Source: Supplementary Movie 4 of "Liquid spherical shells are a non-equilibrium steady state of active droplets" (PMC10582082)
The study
A cell-free synthetic system. A carbodiimide fuel (DIC) converts a peptide into a short-lived, positively charged product, which binds the polyanion polystyrene sulfonate (pSS) to form liquid coacervate droplets; the product then hydrolyses back to the peptide. The authors test how ongoing activation and deactivation affect droplet form.

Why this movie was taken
It follows one representative droplet, from the smaller size class studied, under continuous fuelling. Aqueous microreactors (10 mM peptide precursor, 5 mM pSS, 200 mM MES, pH 5.3) sit in fluorinated oil holding 0.5 M DIC, which diffuses in. The droplet material is shown by the dye sulforhodamine B (0.1 µM), displayed in a black-to-orange/yellow false-colour intensity scale; dark surroundings are low signal. Single-panel confocal time-lapse; imaging began 2 h after fuel addition, and the printed clock runs from 0 to 19 min, with roughly 39 distinct frames (about 0.5 min apart). Scale bar 10 µm. The microreactor edge is not marked.

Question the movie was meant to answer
Under continuous fuel supply, what happens over time to the droplet's size, outline and internal fluorescence, if anything?

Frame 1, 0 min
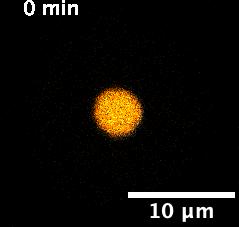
This is a coacervate droplet kept in existence by a chemical reaction cycle. DIC seeps from the surrounding oil into the aqueous microreactor and activates the peptide. In closely related fuelled pSS droplets, carbodiimide turns a C-terminal aspartate into an anhydride, removing two negative charges, and the anhydride hydrolyses with a half-life near 45 s (PMC9828839). The cationic product binds many sites on the pSS chains and condenses with them into a liquid, which should persist only while activated peptide is resupplied. If activation occurs mainly in the surrounding solution, product must diffuse inward while decaying on the way, and droplet size decides whether it reaches the centre. The experiment asks whether a small droplet under this turnover grows, shrinks, deforms or hollows out.

After 2 h of fuelling, the droplet is already condensed, about 4.3 µm across. Its round outline fits a liquid whose interfacial tension minimises its surface. Sulforhodamine B is strongly enriched over the dilute phase and fills the interior to the centre, with only fine-grained noise and no dark core, so product probably still holds pSS together throughout. The dye reports partitioning into the droplet, though, not product concentration directly, and one frame cannot tell a steady state from slow growth or decay.

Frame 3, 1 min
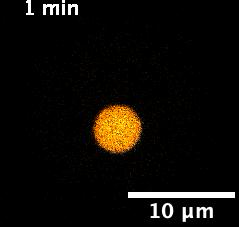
The droplet holds its size and form through the first minute, as expected if incoming activated peptide roughly balances loss by hydrolysis. Its diameter stays near 4.3 µm, its outline remains round, and sulforhodamine B still fills it to the centre without a dark core or a lasting bright rim. One minute is too short to establish a steady state, since a slow imbalance would not yet show, and an unchanged image cannot reveal how fast molecules turn over inside.

The droplet does move, by about 1.6 µm overall, with a small sideways step that reverses. The very faintly dyed solution around it, a disc about 15 µm across that is probably the microreactor's cross-section, stays put, so the droplet moves inside its container and stage drift does not explain it. A freely suspended sphere of this size in water could diffuse that far in a minute, so Brownian motion is enough, though one short track cannot exclude local flow. Nothing here requires reaction-driven propulsion. The slightly crisper edge probably reflects a small change in focus.

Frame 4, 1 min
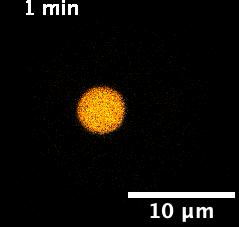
The droplet is still maintained, with no sign that supply and loss of activated peptide have drifted apart. Its diameter remains about 4.3 µm and its outline round, so interfacial tension still governs its shape. Sulforhodamine B fills the interior to the centre, giving no hint of a dye-poor core. The slightly weaker signal toward the margin is no clear internal gradient, since optical blur at a curved edge would produce it too.

What changes is position: the droplet moves about 2.3 µm, farther than over the whole preceding interval, without stretching or leaving material behind. It crosses from one side of the faintly dyed solution to the other while that solution stays in place, so stage drift is not the cause. A free sphere this size in water would typically diffuse about 3 µm within the focal plane in half a minute, so thermal motion suffices and the larger step does not imply propulsion. It does suggest that the droplet is probably not pinned to a surface.

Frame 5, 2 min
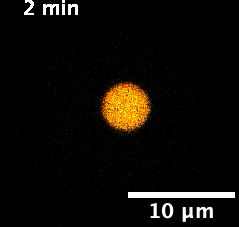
The droplet keeps its material balance: after roughly another half minute of turnover it is still about 4.3 µm across and round, with no measurable growth or shrinkage. Sulforhodamine B still reaches the centre at a similar level, and the faintly weaker margin remains within what edge blur and noise could produce. A short path inward probably helps, because diffusion time scales with radius squared and the radius is only about 2.2 µm. Whether that is enough for fresh product to reach the middle is not obvious: in a related dense pSS phase early in its fuel cycle, peptide diffused at only about 0.007 µm²/s (PMC9828839), slow enough that much would hydrolyse on the way. The peptide here may diffuse faster, or may also be activated inside. The frames measure none of these rates.

The droplet shifts another 2.3 µm or so as an intact sphere, again within the thermal range for a free particle of this size. Its unchanged size and dye level after moving give no sign of a strong local difference in product supply over this distance.

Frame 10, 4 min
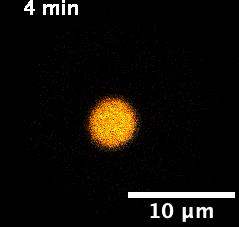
The droplet still shows no net gain or loss of material through about two more minutes of turnover, which strengthens the case for approximate balance between product supply and hydrolysis. It stays about 4.3 µm across, and sulforhodamine B reaches the centre at a similar level, so no dye-poor core is developing. Its margin softens during the interval and the outline looks faintly taller in the last frame, but edge blur from a small focus shift or motion could explain both.

The droplet wanders rather than travels: steps of roughly 0.3-1.4 µm reverse direction, leaving it only about 2 µm from where it started. This argues against steady flow or sustained propulsion. A free sphere in open water would typically spread about 7 µm over five such intervals, so the droplet seems to be held near the middle of its microreactor. A dense droplet lying in the bottom of a rounded container would behave this way, though slower diffusion near an interface could also shorten so few steps.

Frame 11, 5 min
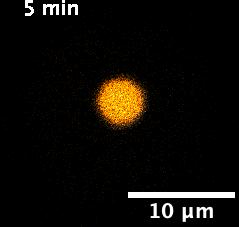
The droplet remains close to material balance, so after about five minutes of fuelled turnover nothing suggests that hydrolysis is outrunning the supply of activated peptide. It is still about 4.2-4.3 µm across and sulforhodamine B reaches its centre at a similar level, so no dye-poor core or shell is forming. The faintly taller outline has not grown into an elongation, and at this edge blur the droplet is effectively round. Interfacial tension therefore still sets its form, with no budding or sustained stretching.

The intact droplet moves about 2.2 µm, more than in the small steps just before, and in doing so crosses back over the middle of the microreactor. A droplet jostled thermally inside a shallow bowl would do this: it can take long steps, but they tend to bring it back. The unchanged size and dye level suggest that this movement does not noticeably alter its supply of product.

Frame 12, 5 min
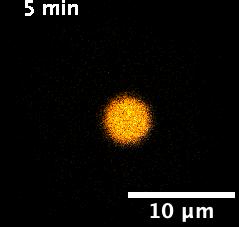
The droplet shows no visible net change, so resupply of activated peptide still appears to keep pace with hydrolysis to within what half a minute of imaging can resolve. It remains about 4.2 µm across and round, and sulforhodamine B still fills it to the centre. The slightly brighter patch near the middle is no larger than the grainy noise, so it is not evidence of an internal compartment or of product accumulating there. The lack of a dye-poor core fits product reaching the centre, but would also persist if product fell there while staying high enough to keep pSS condensed.

The droplet moves about 1.8 µm without stretching or shedding material, again crossing to the other side of the microreactor's middle. That is an ordinary thermal step for a sphere of this size, so it needs no reaction-driven force.

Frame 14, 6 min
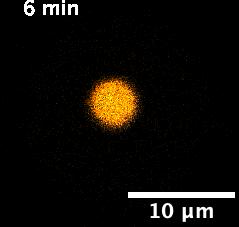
The droplet stays in approximate material balance through another minute of fuelled turnover: it remains about 4.2 µm across, and sulforhodamine B still reaches the centre at a similar level. The bright patch seen near the middle last time has not persisted, which supports reading it as noise rather than a compartment.

The outline stays round, and what might look like a very faint bump on one side of the rim in the latest frame is no larger than the ordinary roughness of this soft edge. An attached droplet of about 0.6 µm or more would stand out clearly, so nothing that size is budding from or fusing with this one.

The droplet moves about 2 µm in two roughly similar steps of about 1 µm, both in much the same direction and passing the middle of the microreactor. Two aligned steps are common in random motion, so thermal jostling is enough.

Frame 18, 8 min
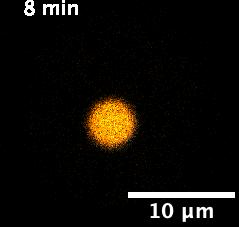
The droplet stays in approximate material balance through about two more minutes of fuelled turnover. It remains about 4.2 µm across and round, and sulforhodamine B fills it to the centre at a similar level, so no dye-poor core is forming and nothing is budding from the rim.

The droplet takes steps of roughly 1 µm, changing direction, then one of about 2 µm. This argues against steady flow or propulsion. Over eight minutes it has never been more than about 2 µm from the middle of the microreactor, although a free sphere in water would typically have spread more than 10 µm. It is therefore confined, and its step sizes reflect the small region it explores as well as any drag. A free droplet would also probably have left the confocal section by now. Most likely it lies at the bottom of the rounded microreactor, where closely related peptide-pSS droplets are known to settle (PMC9400878).

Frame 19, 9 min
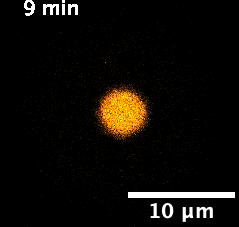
The droplet shows no net change over this half-minute, so product supply and hydrolysis still appear closely matched. It remains about 4.2 µm across and round, and sulforhodamine B fills it to the centre at a similar level, with no dye-poor core or shell. Volume scales with the cube of diameter, so an edge uncertainty of about 0.2 µm could hide a volume change of roughly 10-15%. Across nine minutes, the droplet's net gain or loss is therefore probably small, but not shown to be zero. Very slow turnover would give the same picture, and this movie has no fuel withdrawal to test it. In closely related peptide-pSS droplets whose fuel runs out, however, volume falls exponentially at the rate of anhydride hydrolysis (PMC9400878), so a droplet this steady is probably being resupplied.

The droplet moves about 1.4 µm as an intact sphere, back toward the middle of the microreactor, as expected if it is jostled thermally on a curved floor.

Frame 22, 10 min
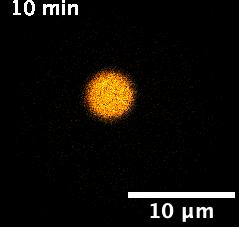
The droplet remains in approximate material balance through about 1.5 more minutes of fuelled turnover, now ten minutes into imaging. It is still round and about 4.2 µm across, unchanged within the edge blur, and sulforhodamine B reaches the centre with no dye-poor core, shell or budding. The dye has not visibly faded under repeated scanning either. The steady signal is therefore unlikely to be hiding a gradual loss of droplet material, though bleaching offset by fresh dye entering from the solution would look the same. The softer margin now is within the variation seen before.

The droplet's motion is uneven: two small steps of about 0.5 and 0.2 µm, then one of about 2.3 µm largely back the other way. Reversal argues against steady flow or sustained propulsion, and such spread is normal for thermal motion. The last step is the droplet's own, because the faintly dyed solution around it does not shift with it.

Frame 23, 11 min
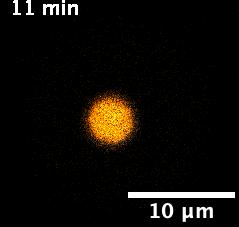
The droplet shows no resolvable net gain or loss of material over this step, so supply of activated peptide and hydrolysis still appear closely matched. It stays round and about 4.2 µm across, and sulforhodamine B fills it to the centre at a similar level, with no dye-poor core or shell.

The margin is more diffuse than before, with a slightly narrower bright disc inside a faint fringe. This is probably not the surface dissolving or a dilute layer forming. Since the first minutes the faint cross-section of the surrounding solution has widened from about 15 to 16 µm, which would happen if the confocal section now cuts the rounded microreactor at a slightly higher level. The same shift would take it off the droplet's widest level and soften the margin. The droplet itself need not have moved up or down.

The droplet moves about 2.4 µm without stretching or shedding material, matching its longest earlier steps. Thermal motion is still enough.

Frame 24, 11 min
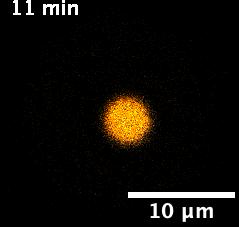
The droplet again shows no net gain or loss of material that this step can resolve, as expected if newly activated peptide replaces what hydrolyses. It remains about 4.2 µm across and round, and sulforhodamine B reaches the centre at a similar level, with no dye-poor core or shell.

The margin is still soft, but the faint fringe has not widened and the bright disc inside it has not shrunk. Progressive dissolution from the surface should have eroded the disc or thickened the fringe, so this supports a small offset from the confocal section over loss of material at the rim. Half a minute could still miss slow erosion.

The intact droplet moves about 1.6 µm, almost entirely sideways, passing across the middle of the microreactor. This is an ordinary thermal step within the range seen so far.

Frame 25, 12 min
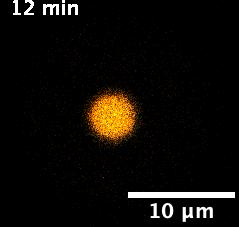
The droplet still shows no resolvable net change: activated peptide appears to be resupplied about as fast as it hydrolyses. It stays round and about 4.1-4.2 µm across, and sulforhodamine B fills it to the centre at a similar level, with no dye-poor core, lasting shell or budding.

The soft margin persists for another half-minute, yet the bright disc inside it has not shrunk appreciably. This further weakens slow dissolution from the surface. It also makes a small, sustained offset from the confocal section more likely than motion during the scan, which should blur successive frames unevenly. Such an offset would barely alter the apparent size: for a sphere this large, a section 0.6 µm off-centre would be only about 4% narrower, close to the slight narrowing since the start. The droplet may therefore have lost nothing at all.

The intact droplet moves about 1.4 µm, mostly sideways and back toward the middle of the microreactor, again an ordinary thermal step.

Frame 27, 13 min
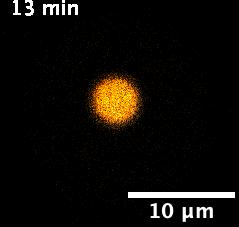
The droplet still gains or loses no resolvable material over about another minute of fuelling, so activated peptide probably continues to be replaced about as fast as it hydrolyses. It stays round and about 4.2 µm across, and sulforhodamine B reaches the centre at a similar level, with no dye-poor core or shell. The soft margin persists without the bright disc shrinking, again favouring focal offset over erosion.

The surrounding solution stays nearly dark, with no new droplets condensing or fusing with this one in the imaged section. Fresh product is therefore probably not building up far above the level needed for condensation, although droplets outside this thin section would be missed.

The droplet moves about 1 µm, then about 2.2 µm largely back the other way, as thermal motion in a confined space would carry it. Steady flow or sustained propulsion would not reverse like this.

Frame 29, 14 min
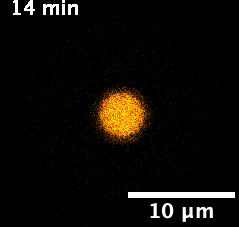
The droplet is still held near balance through about another minute of fuelled turnover, with no resolvable net gain or loss of material. It stays round and about 4.2 µm across, and sulforhodamine B fills the section to its middle at a similar level. The soft margin is no wider, so nothing is eroding the surface.

The absence of a dye-poor core has a limit. Within the section, an empty cavity of about half a micrometre would show as a dim spot, and none does. If the section lies slightly off-centre, as the margin suggests, it could still pass above or below a central cavity narrower than about a micrometre. Product loss toward the middle, if any, has therefore probably not been enough to de-condense a large part of the interior.

The intact droplet moves about 1 µm, then about 0.7 µm after turning partly sideways, and ends near the middle of the microreactor. Short steps there fit a droplet that keeps returning to the lowest point of a curved floor.

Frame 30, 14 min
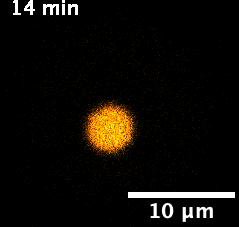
The droplet shows no resolvable net change over this half-minute, so replacement of activated peptide still appears to match its hydrolysis. It remains round and about 4.2 µm across, with no budding. Sulforhodamine B fills the section at a similar level, and the slightly stronger signal toward the middle is within the noise and edge blur seen before.

The lack of voids also narrows the limit I set last time. A free sphere this size in water should turn substantially by thermal rotation in roughly half a minute. A cavity away from the droplet's centre would therefore probably have entered the confocal section in some frames, unless buoyancy or hindered rotation kept it out. A small central cavity could still be missed.

The intact droplet moves about 1.7 µm away from the middle of the microreactor, a larger step than the last two but ordinary for thermal motion.

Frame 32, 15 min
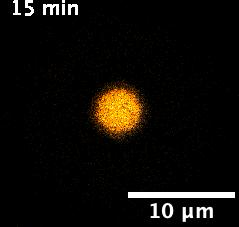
The droplet again neither gains nor loses resolvable material over about a minute, so newly activated peptide still appears to replace what hydrolyses. It remains round and about 4.1-4.2 µm across, and sulforhodamine B reaches the middle at a similar level. A small dim fleck just off-centre appears only in the latest frame and is no deeper than the noise grain, so it is not evidence of a cavity opening. A real void should persist or grow.

The margin is fairly compact at the start of the interval, then shows a wider faint fringe around a bright disc of nearly the same size. A slight change in the level of the confocal section relative to the droplet explains this better than erosion, which should also shrink the disc. The focus may have shifted, the droplet may have bobbed slightly, or motion during the scan could contribute.

The intact droplet moves about 1.2 µm, then about 0.7 µm in a broadly similar direction, back to almost the middle of the microreactor. Two aligned steps remain common in random motion and do not require propulsion.

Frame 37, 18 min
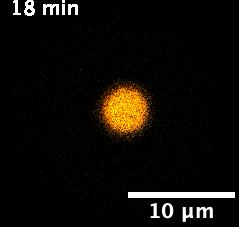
The droplet stays near balance through about 2.5 more minutes of turnover, so fresh activated peptide still appears to replace what hydrolyses. It remains round and about 4.2 µm across, and sulforhodamine B reaches the middle at a similar level. The off-centre dim fleck disappears by the next frame and no dye-poor spot grows in its place, which supports noise over a cavity. The faint fringe varies while the bright disc keeps its size, again favouring small focal offsets over erosion.

The droplet takes steps of roughly 0.7-1.6 µm with repeated reversals, ending only about 0.6 µm from where it began. Five unconfined random steps of these sizes would typically carry it nearly 3 µm. One such return could be chance, but over 18 minutes net displacement does not grow with time: the droplet is about as far from its position half a minute ago as from its position many minutes ago. That is the mark of confinement around the middle of the microreactor, most simply by a dense droplet sliding back down a curved floor. It also explains the step sizes without extra drag.

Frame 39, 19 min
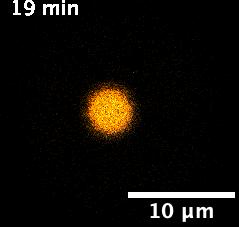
The droplet at 19 min is as it began, a filled liquid sphere whose gain of activated peptide still appears to match its loss by hydrolysis. It remains round and about 4.2 µm across, and sulforhodamine B reaches the middle at a similar level. The tiny dim specks there are no larger than noise, so no cavity is opening. The margin is the softest so far, but the microreactor's faint cross-section is also near its widest, so the section level probably accounts for it.

Over 19 minutes this small droplet therefore neither visibly grows, shrinks, divides nor hollows out. Its short radius probably favours a filled core, but by how much is uncertain. At the 0.007 µm²/s measured for peptide in a related dense pSS phase (PMC9828839), diffusion to the middle would take a couple of minutes, longer than that system's 45 s product half-life. Faster diffusion here, activation inside the droplet, or a core that tolerates some product loss would each keep it filled. A steady size does not show that turnover sets a preferred size, which would require seeing the droplet return after a disturbance.

The intact droplet moves about 1.2 µm, then barely 0.2 µm, still close to the middle of the microreactor.

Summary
This synthetic droplet depends on a chemical cycle. DIC entering from the oil activates the peptide, the cationic product binds pSS and condenses with it, and hydrolysis returns the product to weakly binding peptide. After 2 h of fuelling (clock 0 min), the droplet is already a round liquid sphere about 4.3 µm across, filled with sulforhodamine B. The notes follow it to 19 min, and the recording runs on to 38 min. Throughout, it stays round, filled and at a similar dye level, which suggests that product supply and loss are nearly balanced. No budding, fusion or cavity appears; a dim fleck near 15 min is noise. The margin softens gradually to about 19 min, with an apparent narrowing of 3-4%, then sharpens again and the diameter returns to about 4.35 µm by 38 min. That recovery fits a shift in focal level, not erosion. The droplet wanders in steps of up to 2.4 µm in the first 19 min (one of 3.7 µm comes near 24 min), yet stays within about 2 µm of the middle of its microreactor.

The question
Nothing lasting happens to this droplet's size, outline or internal fluorescence. Comparing the sharpest early and late frames, its diameter differs by about 1%, or a few per cent in volume. An empty cavity of about half a micrometre in the section would have shown. The movie answers the descriptive question clearly for one droplet. It answers the mechanism only partly, because the dye does not measure product and fuel is never withdrawn. In closely related peptide-pSS droplets that run out of fuel, volume decays at the anhydride hydrolysis rate (PMC9400878), so slow turnover is an unlikely reason for this stability. Size dependence needs the companion recordings: with the same composition, a droplet about 19 µm across swells to about 25 µm and hollows over 45 min (its centre dims from about 30 min), and a shell about 30 µm across persists, while droplets of 1-3 µm beside them show no obvious hollow.

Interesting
First, the droplet is confined. Its net displacement is no larger after ten minutes than after half a minute, while the faint disc of solution around it stays still, so neither stage drift nor recentring explains the track. A dense droplet resting on the curved microreactor floor would do this, and related droplets do settle there (PMC9400878). Confidence is fairly high for confinement, moderate for the floor. Z-stacks including the oil interface would test it.

Second, the softer margin and the width of the microreactor's cross-section rise and fall together, from about 15 to 17 µm and back to 14. A focal section drifting up and then down through a droplet near the floor explains both. Confidence is fairly high; z-stacks with labelled pSS would confirm it.

Third, how the core stays filled is open. Peptide diffusion measured in a related dense pSS phase, 0.007 µm²/s with a product half-life near 45 s (PMC9828839), would let product penetrate well under a micrometre before decaying. Diffusion here may be faster, or activation may also occur inside. Bleaching recovery of labelled product in this droplet would test it.

Fourth, no second droplet appears in the section, unlike the companion recordings with many small neighbours. Early fusion may have gathered the condensate into one droplet, but other planes are unseen, so confidence is low. Whole-microreactor stacks would test it.

